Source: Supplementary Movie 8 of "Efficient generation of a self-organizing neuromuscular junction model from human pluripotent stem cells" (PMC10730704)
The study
The authors grow spinal cord neurons and skeletal muscle together in a flat dish from human pluripotent stem cells. They compare cultures from control lines with cultures from patients with type 1 spinal muscular atrophy (SMA), a disease caused by low SMN protein.

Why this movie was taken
It is the light-stimulation test of an SMA patient culture; which patient line is not stated. A virus gives neurons channelrhodopsin-2 fused to GFP (human synapsin promoter), so blue light can make them fire; muscle is not targeted. The film is brightfield, one panel, with no fluorescence shown and no structures labelled. By the methods, images are taken at 10 per second at room temperature, with three 5 ms flashes of 470 nm light every 50 s; flash times are not marked in the two frames seen. The printed clock runs 0.0 to 44.9 s. The text says day 50, but the methods put stimulation 3-4 weeks after virus addition at day 50. No scale is given.

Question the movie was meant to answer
What movement, if any, does the muscle in an SMA culture show when its neurons are stimulated with light?

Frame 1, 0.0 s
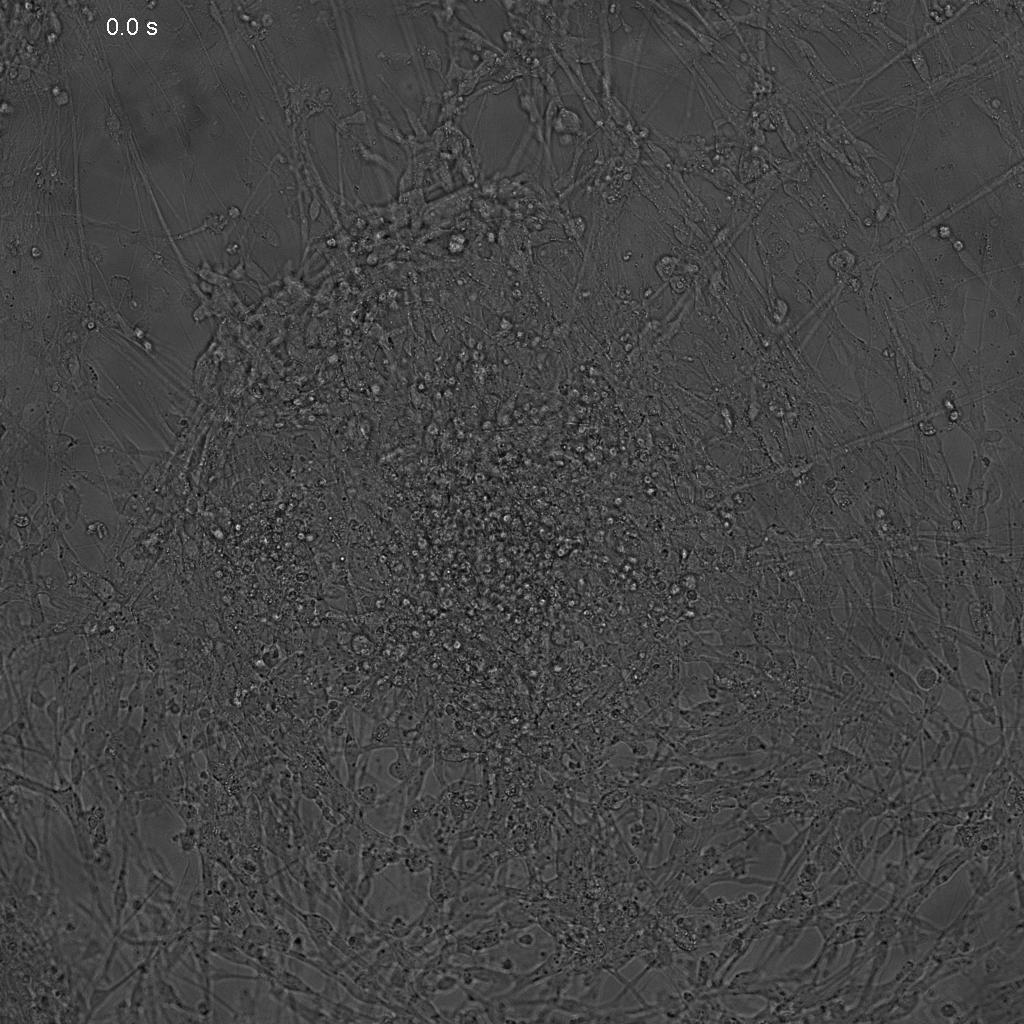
This SMA patient culture holds spinal cord neurons and skeletal muscle derived from the same kind of stem cells, and the test is whether its neurons can still drive its muscle. Blue light opens channelrhodopsin-2 in transduced neurons, and the cation influx depolarises them until they fire. At a working neuromuscular junction, motor axons then release acetylcholine, the muscle fibre's receptors depolarise it, and calcium released from internal stores makes it shorten. Because the muscle is not targeted, light-locked shortening would point to transmission across synapses, whereas twitching unrelated to the flashes could be spontaneous. In other SMA models, low SMN impairs motor neurons and their junctions, so the response may be weak or absent.

At the start, the cells form a dense central mass crowded with small rounded bodies, probably neuronal somata mixed with dying cells, surrounded by a looser mesh of spindle-shaped and elongated cells. Long, straight strands run from the upper margin of the mass across sparsely covered ground; they look taut and could be muscle fibres or axon bundles, which brightfield alone cannot separate. Any contraction in the mass should tug on them. One frame cannot show whether the muscle is at rest, nor which neurons carry channelrhodopsin or contact muscle.

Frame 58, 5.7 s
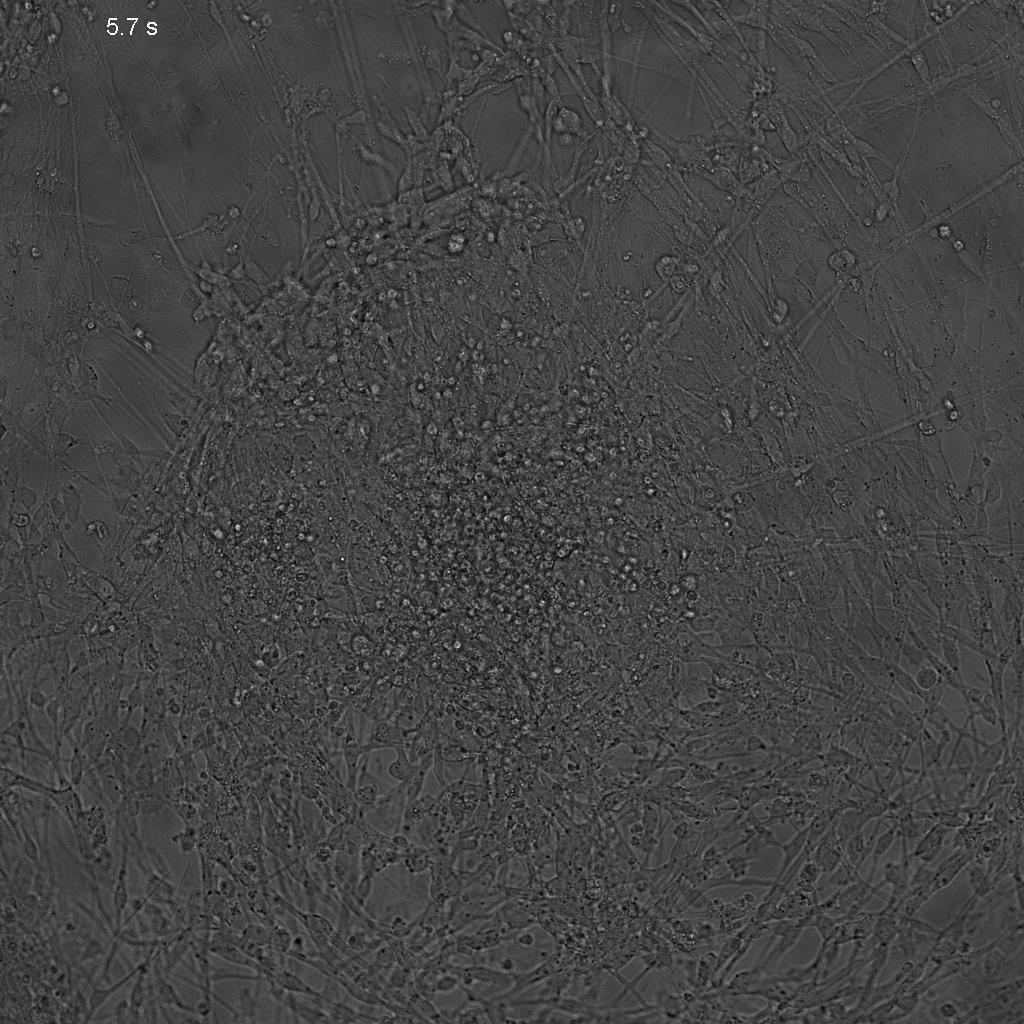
The muscle in this SMA culture is active from 0.0 to 5.7 s, contracting in several separate patches. In the upper half of the central mass, rounded cells on opposite sides are drawn toward each other at about 2.1 s and ease apart again by 3.5 s, as they would if fibres beneath them shortened and relaxed. The mesh on the lower right flank jerks toward the mass at about 2.0 s, by roughly half a small cell's width. The group beyond the upper margin is pulled at the start, lets go, and is pulled again from about 3.2 s. A strip along the upper right flank shortens near 1.8 and 4.3 s, and a link between the lower mass and the right flank does so about every 1.8 s.

Quick pulls of about half a second followed by slower recovery, with two ends converging, are what muscle does; focus change or drifting cells would not do this. The strands at the left edge and the cells at lower left stay still, so the pulling is local. These fibres can therefore release calcium and shorten despite low SMN. Each patch keeps its own timing, which looks spontaneous, but flash times are unknown.

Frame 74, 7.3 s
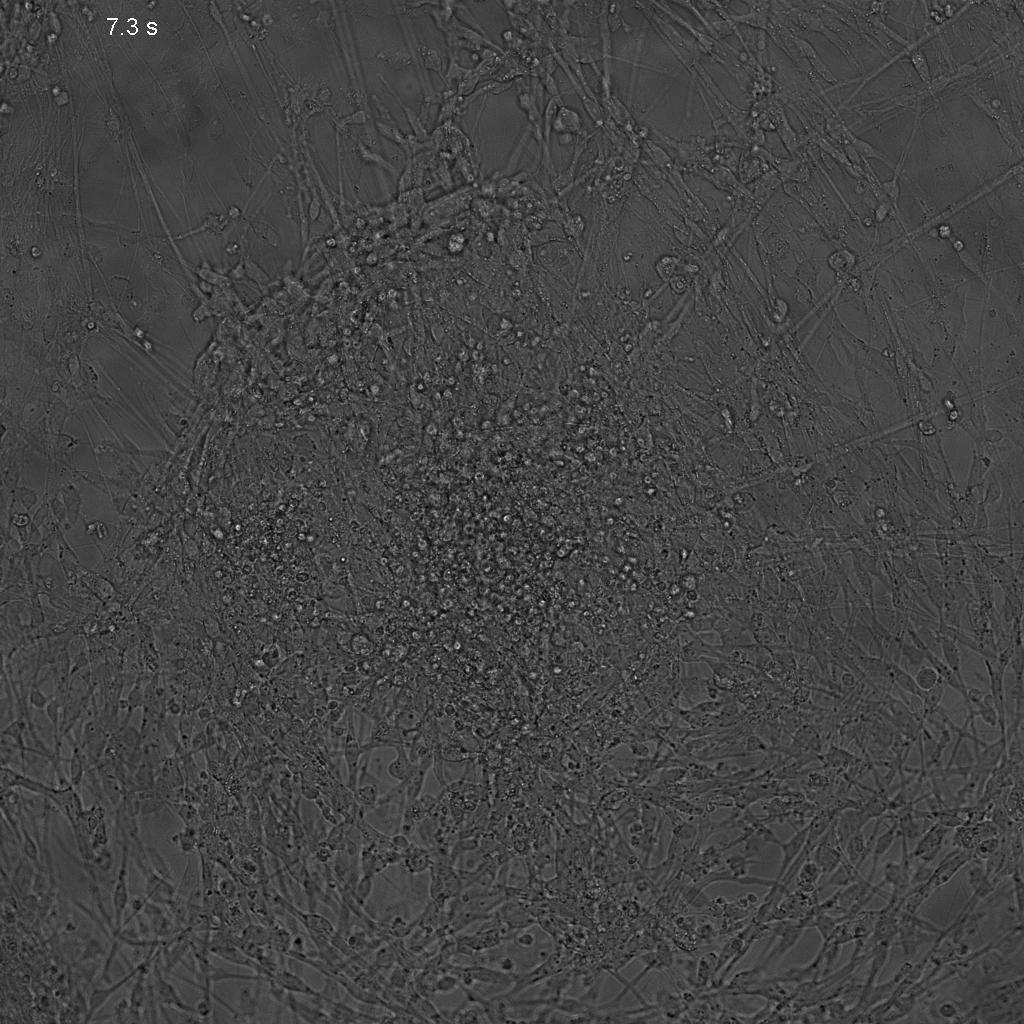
The muscle keeps contracting in patches from 5.7 to 7.3 s. The mesh on the lower right flank is pulled toward the central mass again at about 6.6 s, by about the same half a cell's width as in its last stroke some 4.6 s earlier, and stays pulled in. The strip along the upper right flank shortens near 6.8 s. The group beyond the upper margin eases back to its relaxed position by about 7.1 s and then starts another pull.

The strands at the upper-left margin keep their length and angle, and the cells beside them hold their spacing, so force from the active patches does not reach that side. The upper half of the mass is between strokes.

The same sites are active again, each after its own delay, so these are probably separate fibres or small groups with their own pacemaking or their own nerve input. With no flash marked, a light-evoked stroke cannot be told from a spontaneous one.

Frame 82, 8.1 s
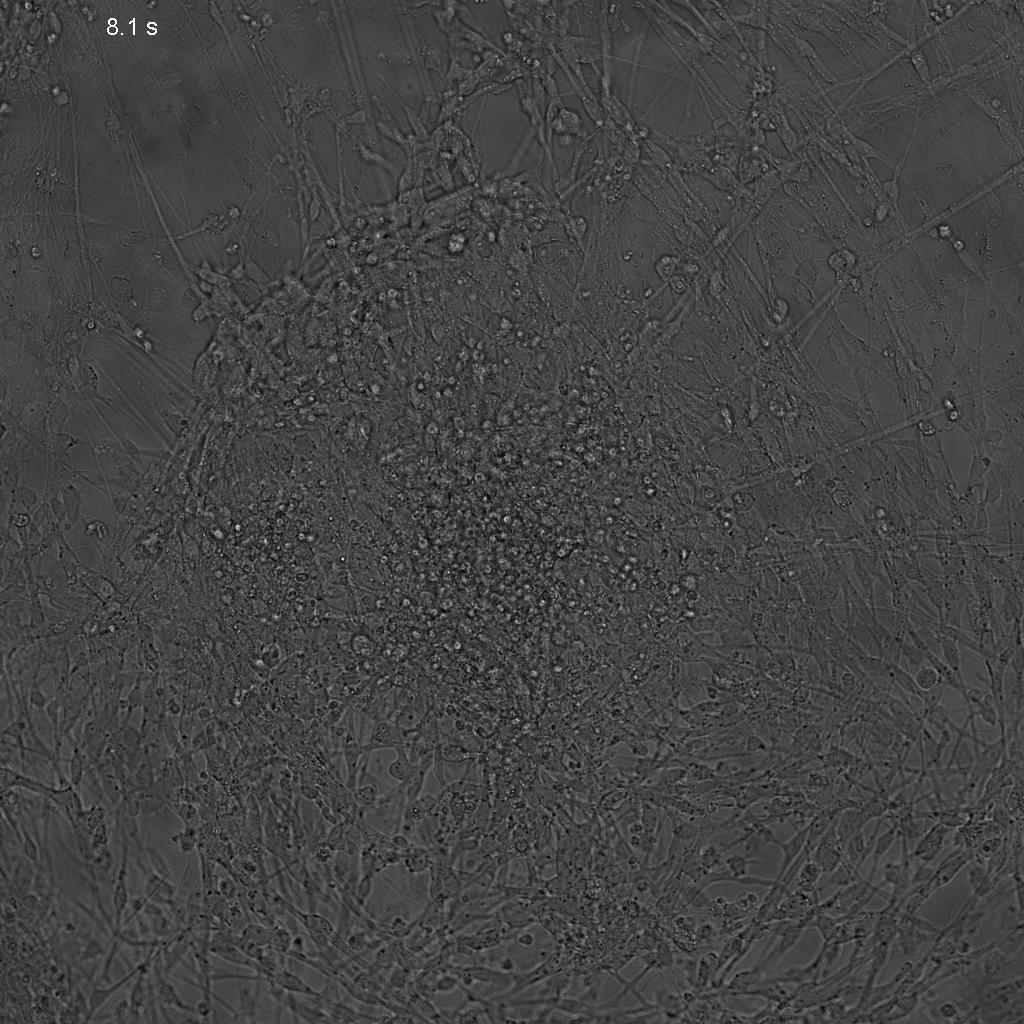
The muscle continues its patchy contractions from 7.3 to 8.1 s. The group beyond the upper margin is carried inward along its strands to near its full displacement. The link between the lower mass and the right flank shortens at about 7.5 s, and near 8 s the upper half of the mass begins to draw together, almost 6 s after its last stroke. The mesh on the lower right flank is still pulled in and is only starting to let go.

The strands at the left edge of the mass stay still, which shows how confined the forces are. Within less than a second some patches are shortening, one is holding and others are at rest, so this muscle is not contracting as one sheet. Fibres joined by common nerve drive should start together. Here they probably run on separate triggers, whether their own membrane rhythm or separate motor neurons.

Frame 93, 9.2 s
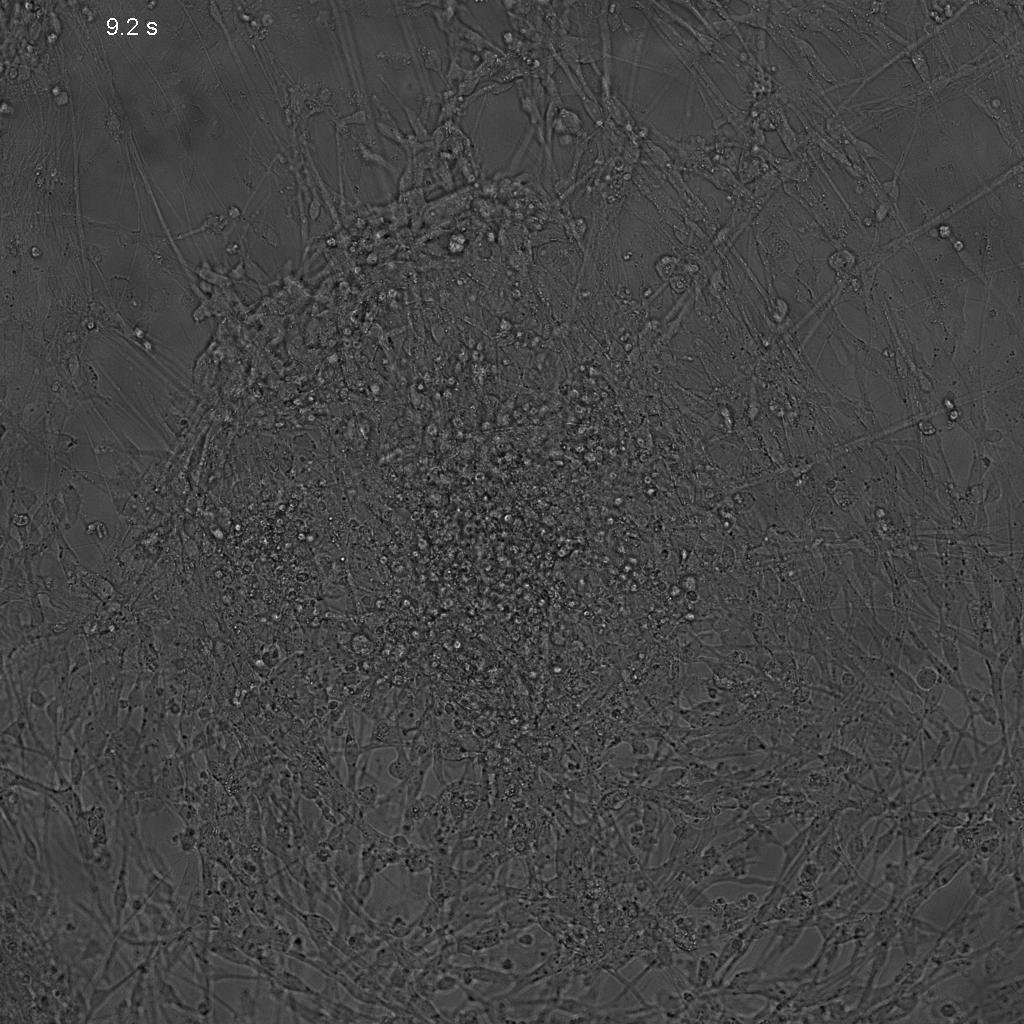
The upper half of the central mass contracts and relaxes from 8.1 to 9.2 s. Its rounded cells are drawn together until about 8.5 s and are most of the way back by 9.2 s, a twitch lasting about one second. That slow time course would suit immature fibres at room temperature. The group beyond the upper margin holds its pull through most of this time and then begins to release, so contractions there last about twice as long as those in the mass. The mesh on the lower right flank is relaxing from its stroke at 6.6 s.

The strands fanning out from the left edge stay straight, so that edge is either passive or anchored too firmly to move. The different contraction lengths suggest that the patches differ in how long calcium stays high, through fibre maturity or repeated firing, though brightfield cannot show which.

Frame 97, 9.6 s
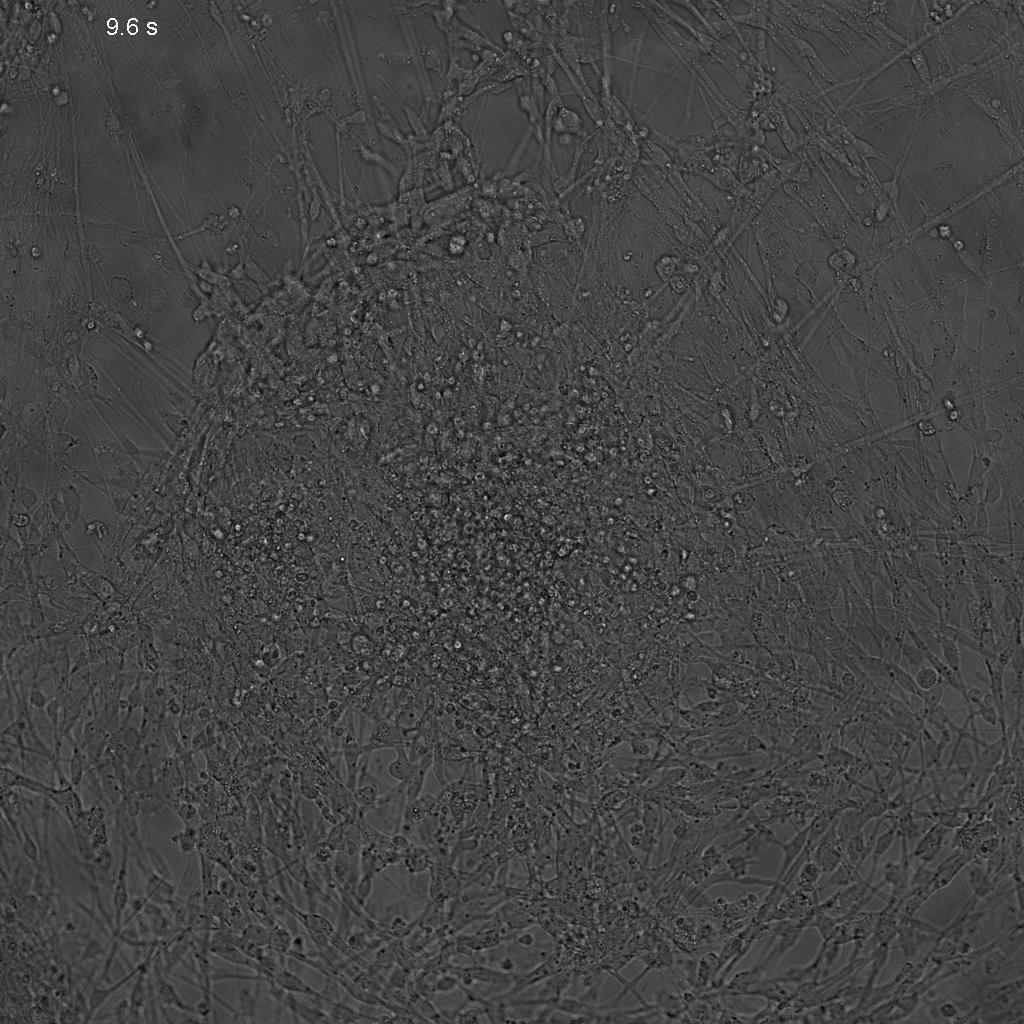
A new patch contracts between 9.2 and 9.6 s: the bright pair of cells just inside the upper margin of the mass is pulled inward, moving little before this and now travelling steadily. The strip along the upper right flank and the link between the lower mass and the right flank also shorten, both near 9.4 s. The group beyond the upper margin is easing back, and the mesh on the lower right flank is still relaxing.

The strands along the left edge do not shorten or bend. The bright pair moves while the group beyond the upper margin relaxes, so neighbouring fibres are not locked together. This patch had been silent for the first 9 s, so some fibres fire rarely while others repeat every few seconds. A light flash could have recruited it, but so could a rare spontaneous discharge, and no flash is marked.

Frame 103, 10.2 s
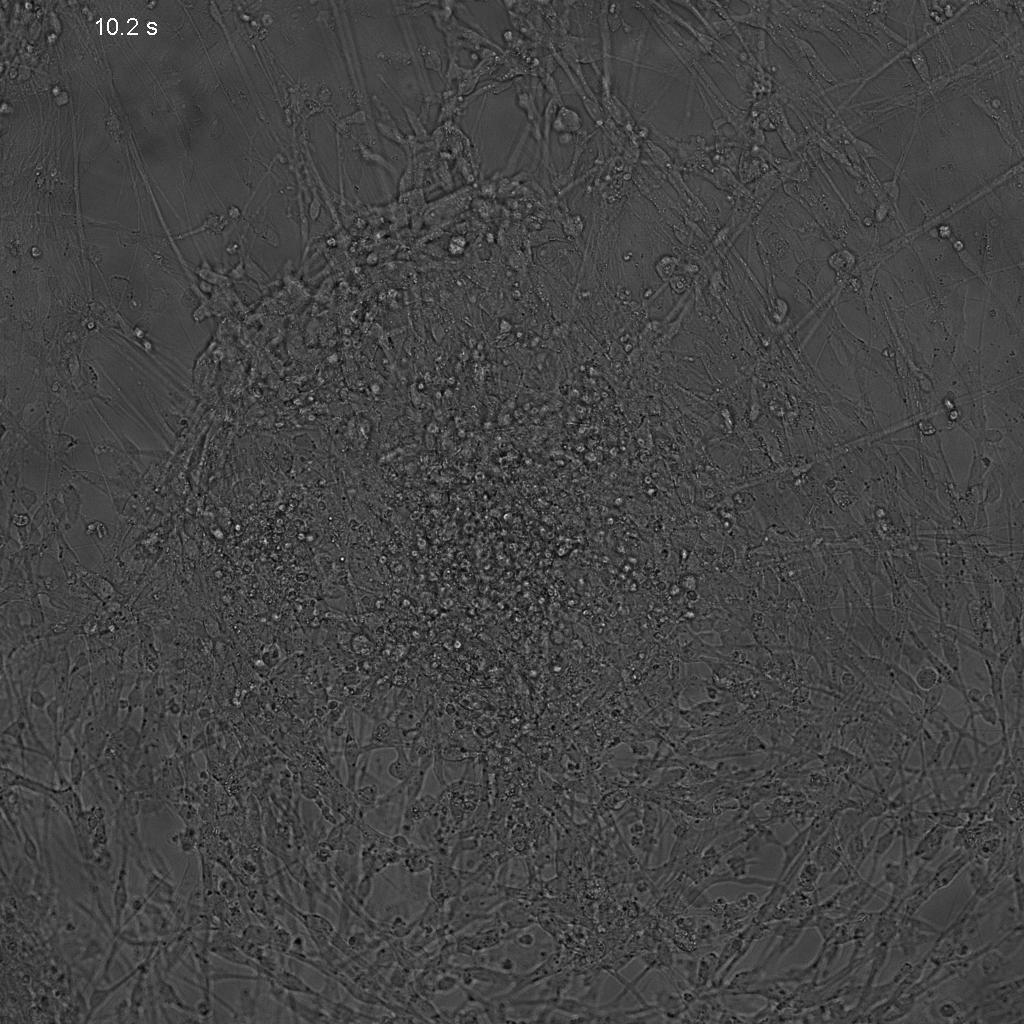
The muscle remains active in patches from 9.6 to 10.2 s. The bright pair just inside the upper margin is drawn farther into the mass, and the group beyond that margin keeps easing back from its last pull. The link between the lower mass and the right flank stays shortened and starts to lengthen, while the outermost mesh on the lower right begins another stroke at about 10.2 s.

The strands fanning from the left edge keep their length and attachments. The bright pair has now been moving inward for about a second, longer than the twitches seen in the mass, so its fibre is probably firing repeatedly or relaxing slowly.

In working motor units, channelrhodopsin current, axon firing and acetylcholine release take milliseconds to tens of milliseconds, and shortening follows within about a tenth of a second or more. A flash reaching many motor units should therefore start many patches almost together. No such common start is seen here.

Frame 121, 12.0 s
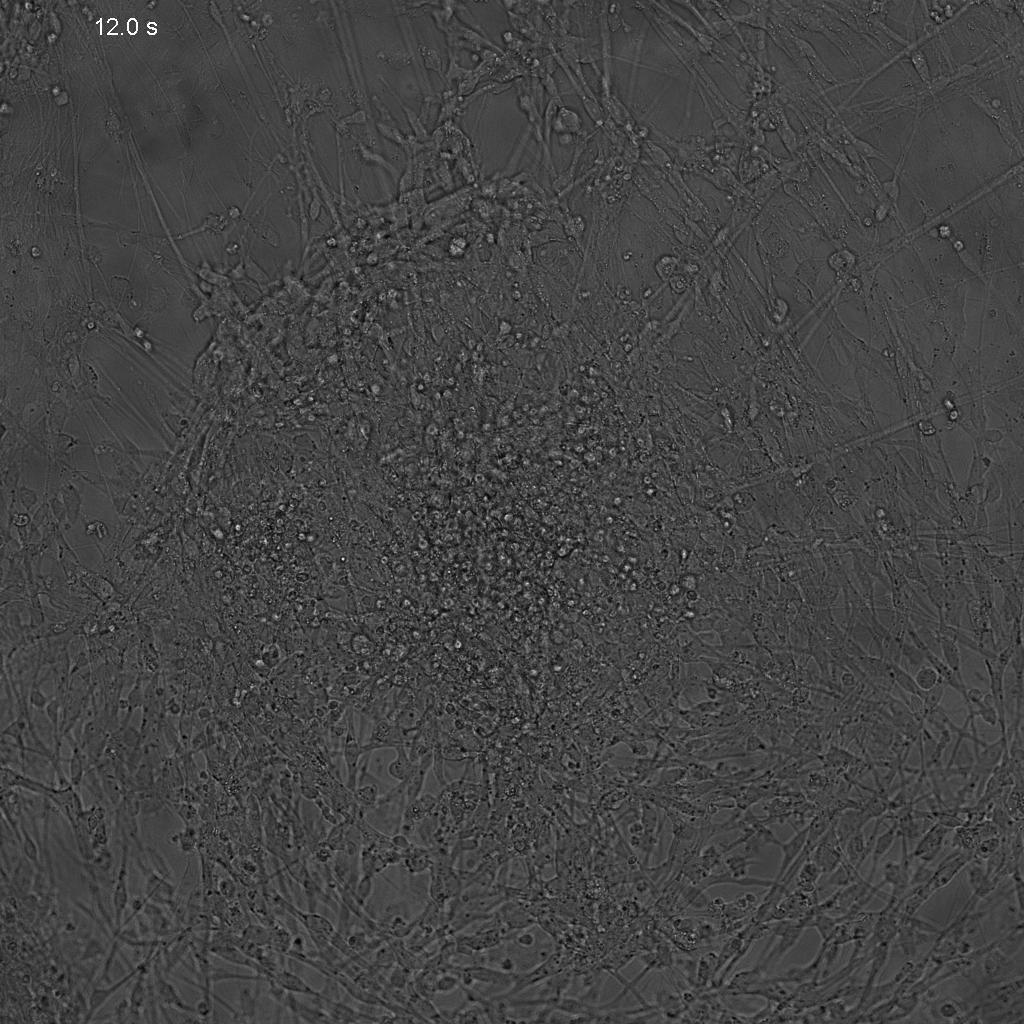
Several patches contract close together between 10.2 and 12.0 s. The group beyond the upper margin, the upper half of the mass and the mesh on the lower right flank all start within about 0.2 s of 11.7 s, one of the largest bursts of movement so far. The lower right flank again moves toward the mass by about half a small cell's width. The bright pair inside the upper margin reaches its furthest inward position near 11.9 s. The left-edge strands stay still.

A near-simultaneous start is what a flash, or one motor neuron driving several patches, would produce. It could also be coincidence among patches that repeat every few seconds: the mass and the lower right flank started together at 2.0 s too, but the flank contracted alone at 6.6 s and the mass alone near 8 s. The link to the right flank fired earlier, at 11.2 s, outside the burst. This is therefore a candidate response, not a demonstrated one.

